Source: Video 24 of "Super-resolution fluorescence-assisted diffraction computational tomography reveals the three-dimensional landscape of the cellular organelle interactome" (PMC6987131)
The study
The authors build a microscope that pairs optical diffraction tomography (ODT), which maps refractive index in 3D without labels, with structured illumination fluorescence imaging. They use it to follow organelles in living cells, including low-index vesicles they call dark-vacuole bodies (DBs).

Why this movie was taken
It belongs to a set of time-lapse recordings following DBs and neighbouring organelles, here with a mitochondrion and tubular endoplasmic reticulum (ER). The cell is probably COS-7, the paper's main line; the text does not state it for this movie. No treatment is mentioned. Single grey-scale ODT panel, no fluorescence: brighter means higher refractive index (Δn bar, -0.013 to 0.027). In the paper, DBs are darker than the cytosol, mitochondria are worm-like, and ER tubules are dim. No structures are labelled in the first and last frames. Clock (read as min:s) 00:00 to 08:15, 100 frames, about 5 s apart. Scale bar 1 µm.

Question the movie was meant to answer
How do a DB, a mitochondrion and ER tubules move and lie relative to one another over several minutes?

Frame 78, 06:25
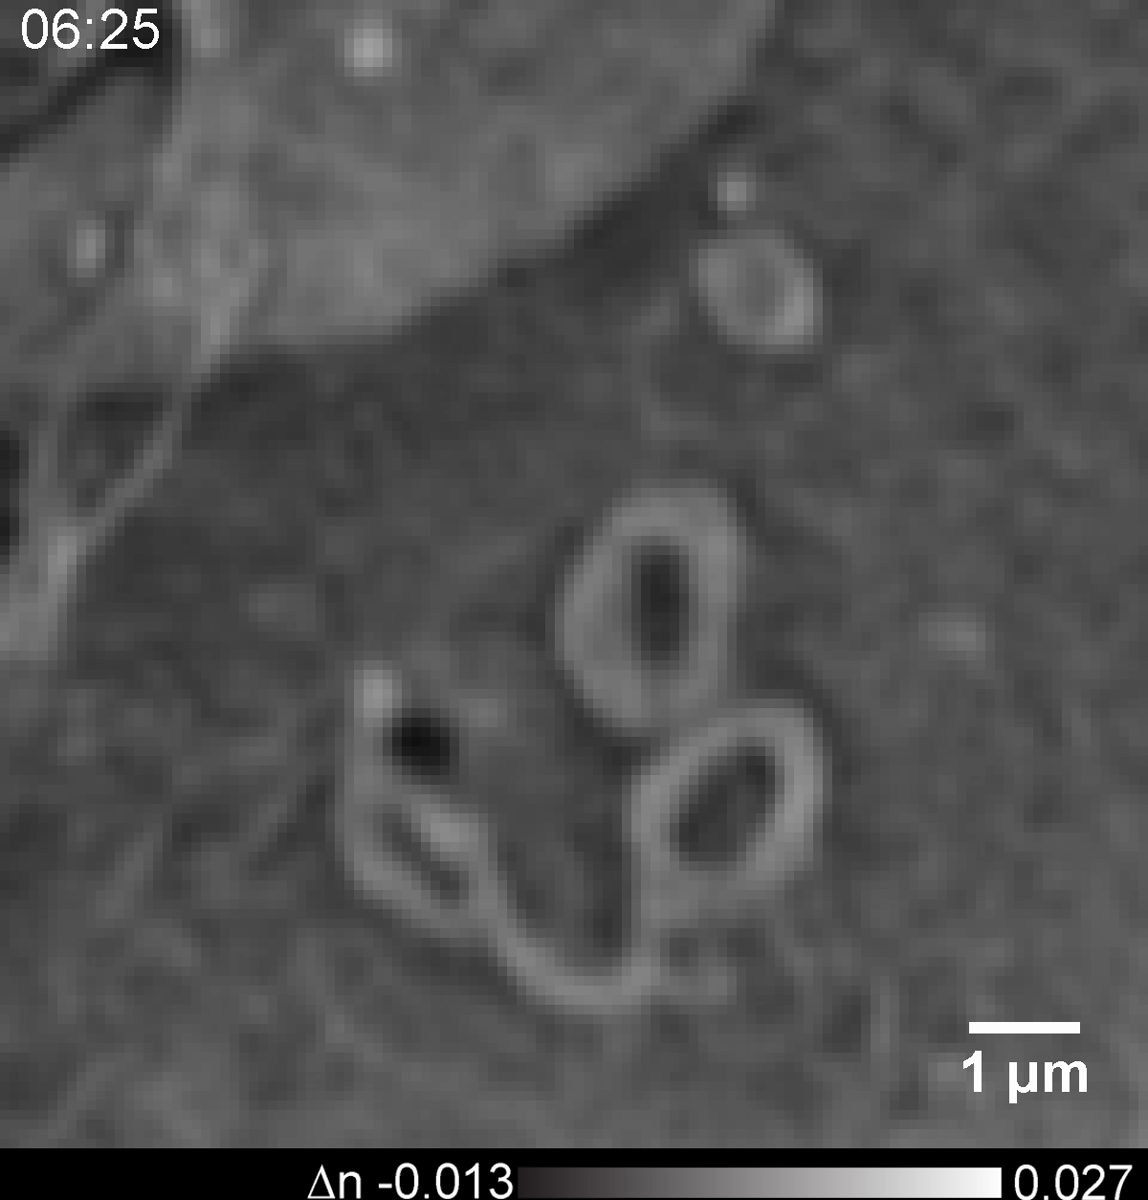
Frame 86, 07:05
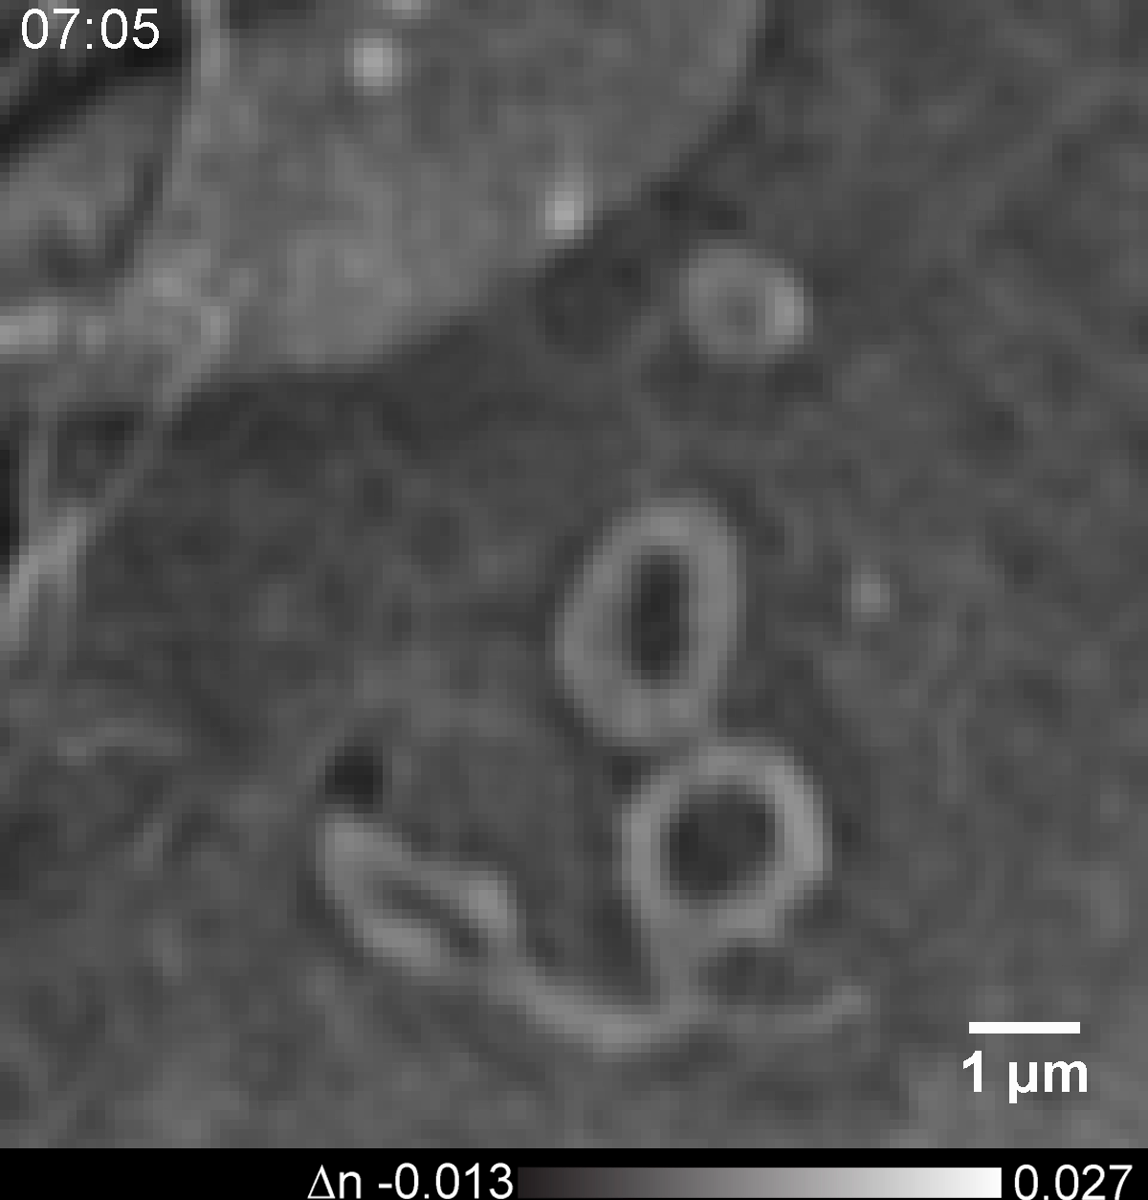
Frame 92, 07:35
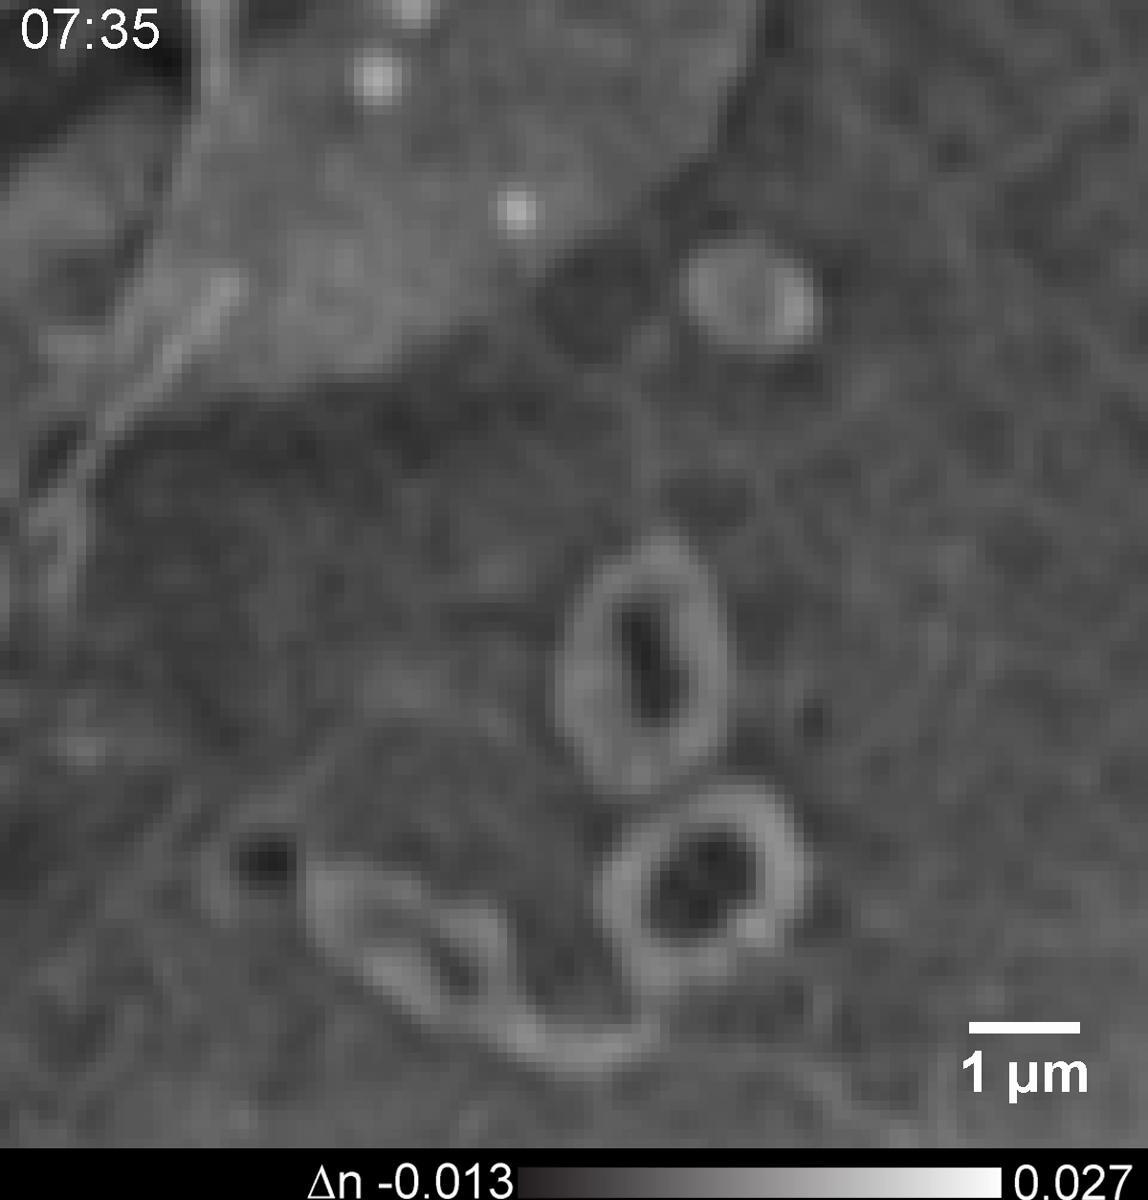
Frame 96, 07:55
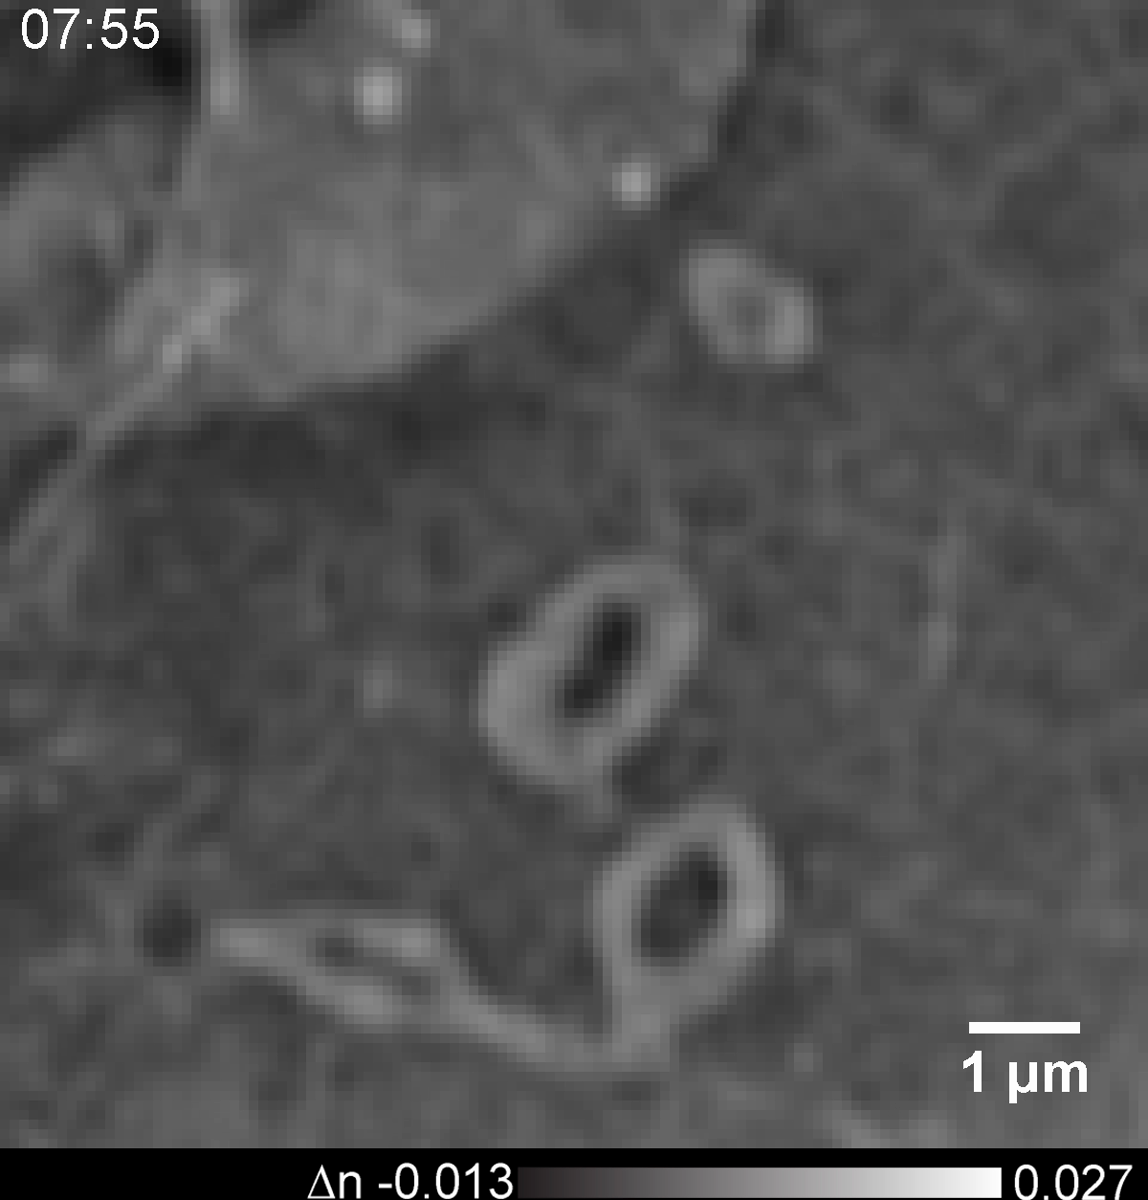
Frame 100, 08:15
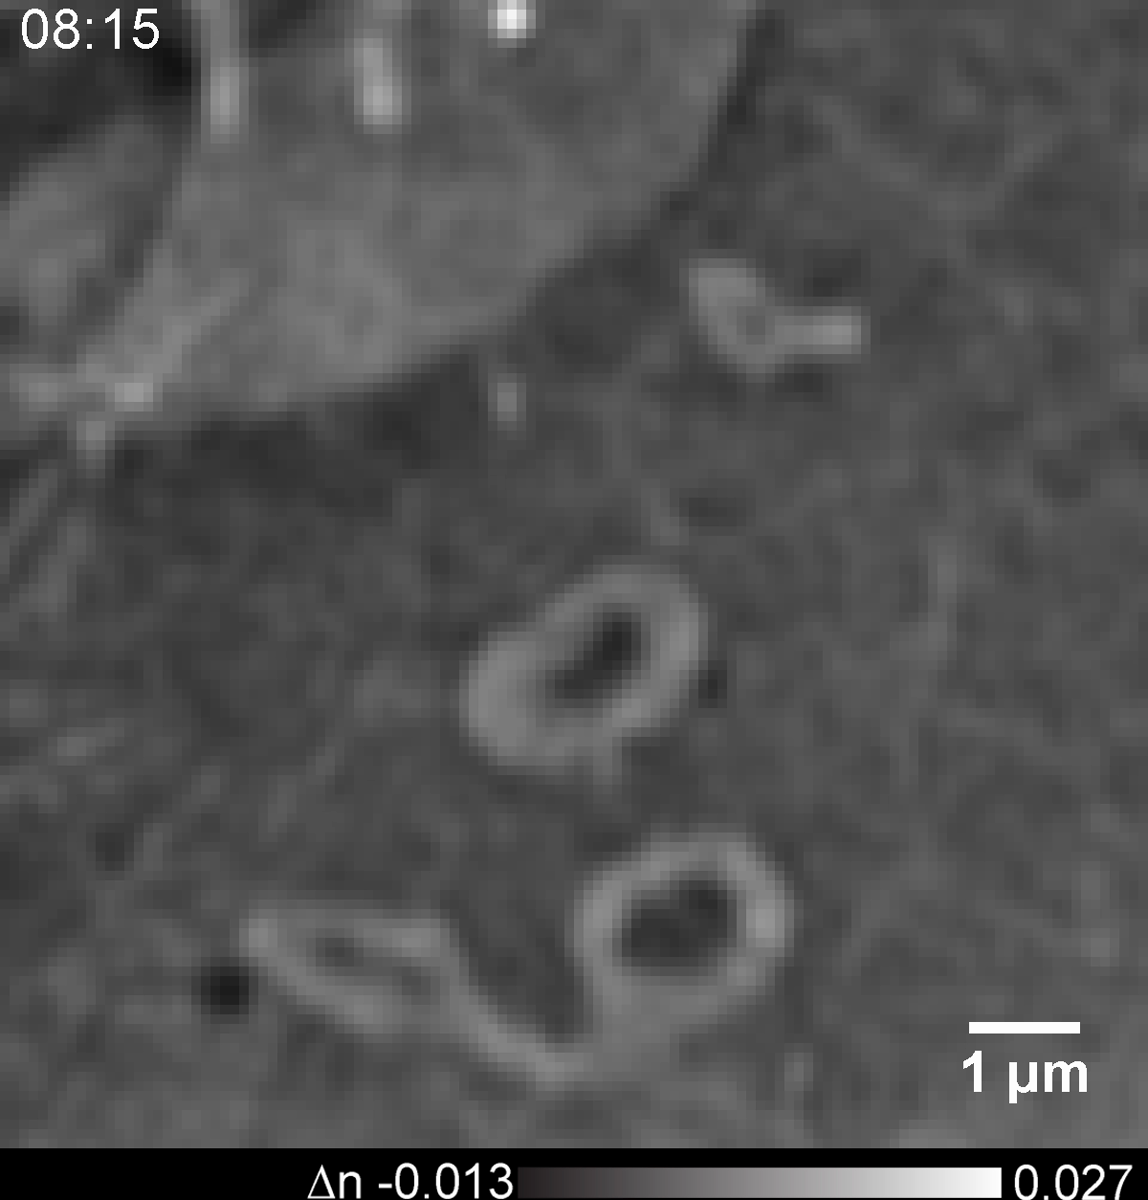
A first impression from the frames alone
The DB heads a mitochondrial tip extension, then both retract. Seen: between 07:35 and 07:55 the DB advances about 1.1 µm and the tip about 0.9 µm. The loop flattens and tapers toward the DB while their distance barely changes. After 08:00 both move back. Inference: a low-index vesicle may tow a mitochondrial tip through a loose contact, or both may ride one track. The return together argues against simple pushing by the mitochondrion. The source paper may already describe DB–mitochondrion contact, but towing would be a specific mechanical role.

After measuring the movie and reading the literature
Vesicle and mitochondrial tip move out and back
In one event in one cell, a small low-density vesicle stayed beside the end of a looped mitochondrion while that end moved out about 0.9 µm and partly back; which of them, if either, pulled the other cannot be told.

The towing idea was not tested: there is one excursion, in one cell, in one plane, at 5 s per frame, with no ER, microtubule or motor label. What is seen is co-movement.

A dark vesicle (DB) sits at the outer end of the smaller loop of a mitochondrion. Late in the movie that end stretches and then shortens with the DB at its tip. The first reader's numbers hold. Between 07:35 and 07:55 the DB moves about 1.10 µm and the mitochondrial front advances 0.88 µm along the same axis. Edge distance stays at 0.31-0.39 µm, leaving a gap of roughly 0.1 µm after allowing for DB size, below the resolution. Comparing the DB with the mitochondrion at another time point spoils the constancy (SD 0.02 µm in step, 0.06-0.19 µm out of step). Background and the top round mitochondrion hardly move.

Several measurements weaken the towing reading. The other loop of the same mitochondrion also shifts, about 0.28 µm along the axis, so perhaps 0.6 µm is true extension (inference). One of two separate mitochondria moved about 0.43 µm left at the same time, though it did not return. The mitochondrial front is level with or ahead of the DB on the axis up to frame 92. On the return both lose about 0.45 µm along the axis, but the DB goes back 0.78 µm in a single step, lands beside the tip, and jitters while the tip does not step out again. Any hold is loose and sliding. In favour of a pull, the DB reached the front of the loop one step before the stretch, without the tip advancing.

A moving ER tubule or shared track is a strong rival: the paper's Figure 5l marks ER at the DB. Elsewhere in the movie mitochondria form pointed corners or arms with no visible DB, so a DB is not required. DB contrast dips near maximal extension, so depth is uncertain.

The paper prints this movie as a DB-ER-mitochondrion complex and describes a DB that carried a mitochondrion. Two of four other movies opened show a DB with a moving mitochondrial end or arm by eye; two do not. Mitochondrial tubules that extend and retract, pulling by hitchhiked organelles and mitochondria carried on ER are already described. What is left as new is one measured example with a DB at the tip.

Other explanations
1) Shared track or moving ER, no pull by the DB: about 30%. For: Fig. 5l marks an ER tubule at the DB at 06:55-08:00; the separate upper mitochondrion shifts about 0.43 µm left between frames 92 and 96, and the other loop about 0.28 µm along the axis. Against: the upper mitochondrion does not come back and the top round one hardly shifts. Faint lines and a rim near the DB may be ER or a reconstruction halo. 2) The mitochondrion extends by itself and the DB rides along: about 17%. For: a mitochondrial corner sharpens and relaxes with no visible DB beside it (frames 6-11) and the small top mitochondrion puts out an arm without one (96-100); the DB also followed the shortening loop at 85-90. Against: the DB was at the front one step before extension. 3) Chance overlap at different depths or artefact: about 3%. DB contrast falls to -28 to -34 at frames 93 and 95-97 against about -39 to -52 in the others, so a depth change or motion blur is possible; only one plane is available.

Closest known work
Nearest: PMC6987131 (opened, source): same movie in Fig. 5l, and DBs that carry or reshape mitochondria in Fig. 4e-f. Left as new: one measured out-and-back of a tip with a DB at it. PMC10998583 (opened, passages): says motors or 'hitchhiked organelles' (citing Wang et al. 2015 and Guo et al. 2018, not opened) can elicit mitochondrial tubulation and that tubules can retract; differs in using optogenetic force, no DB. PMC7478960 (opened, passages): KIF5B-driven mitochondrial tubules extend and retract rapidly, mostly at ER contacts; no DB. PMC11318672 (opened, passages): mitochondria hitchhike on ER tubules; supports the ER rival. PMC5670236 (opened, word search only, no match).

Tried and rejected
Nearest-edge point as the tip: it sometimes picked the DB's rim, so it was replaced by the opened mask's farthest reach and front along the axis. Drift and frame repeats: excluded. Nucleus-edge and lower-left registration: the former wandered up to 0.33 µm, the latter failed from frame 95, so neither was used. Lead-lag test: edge distance is unsigned, partly bounded by DB size and rim, and its mean is lower at some shifts because the shifted DB overlaps the mask; it shows synchrony, not who pulls. Over the whole movie the DB is 0.31-0.57 µm from some bright organelle, so closeness alone is not special to this episode.

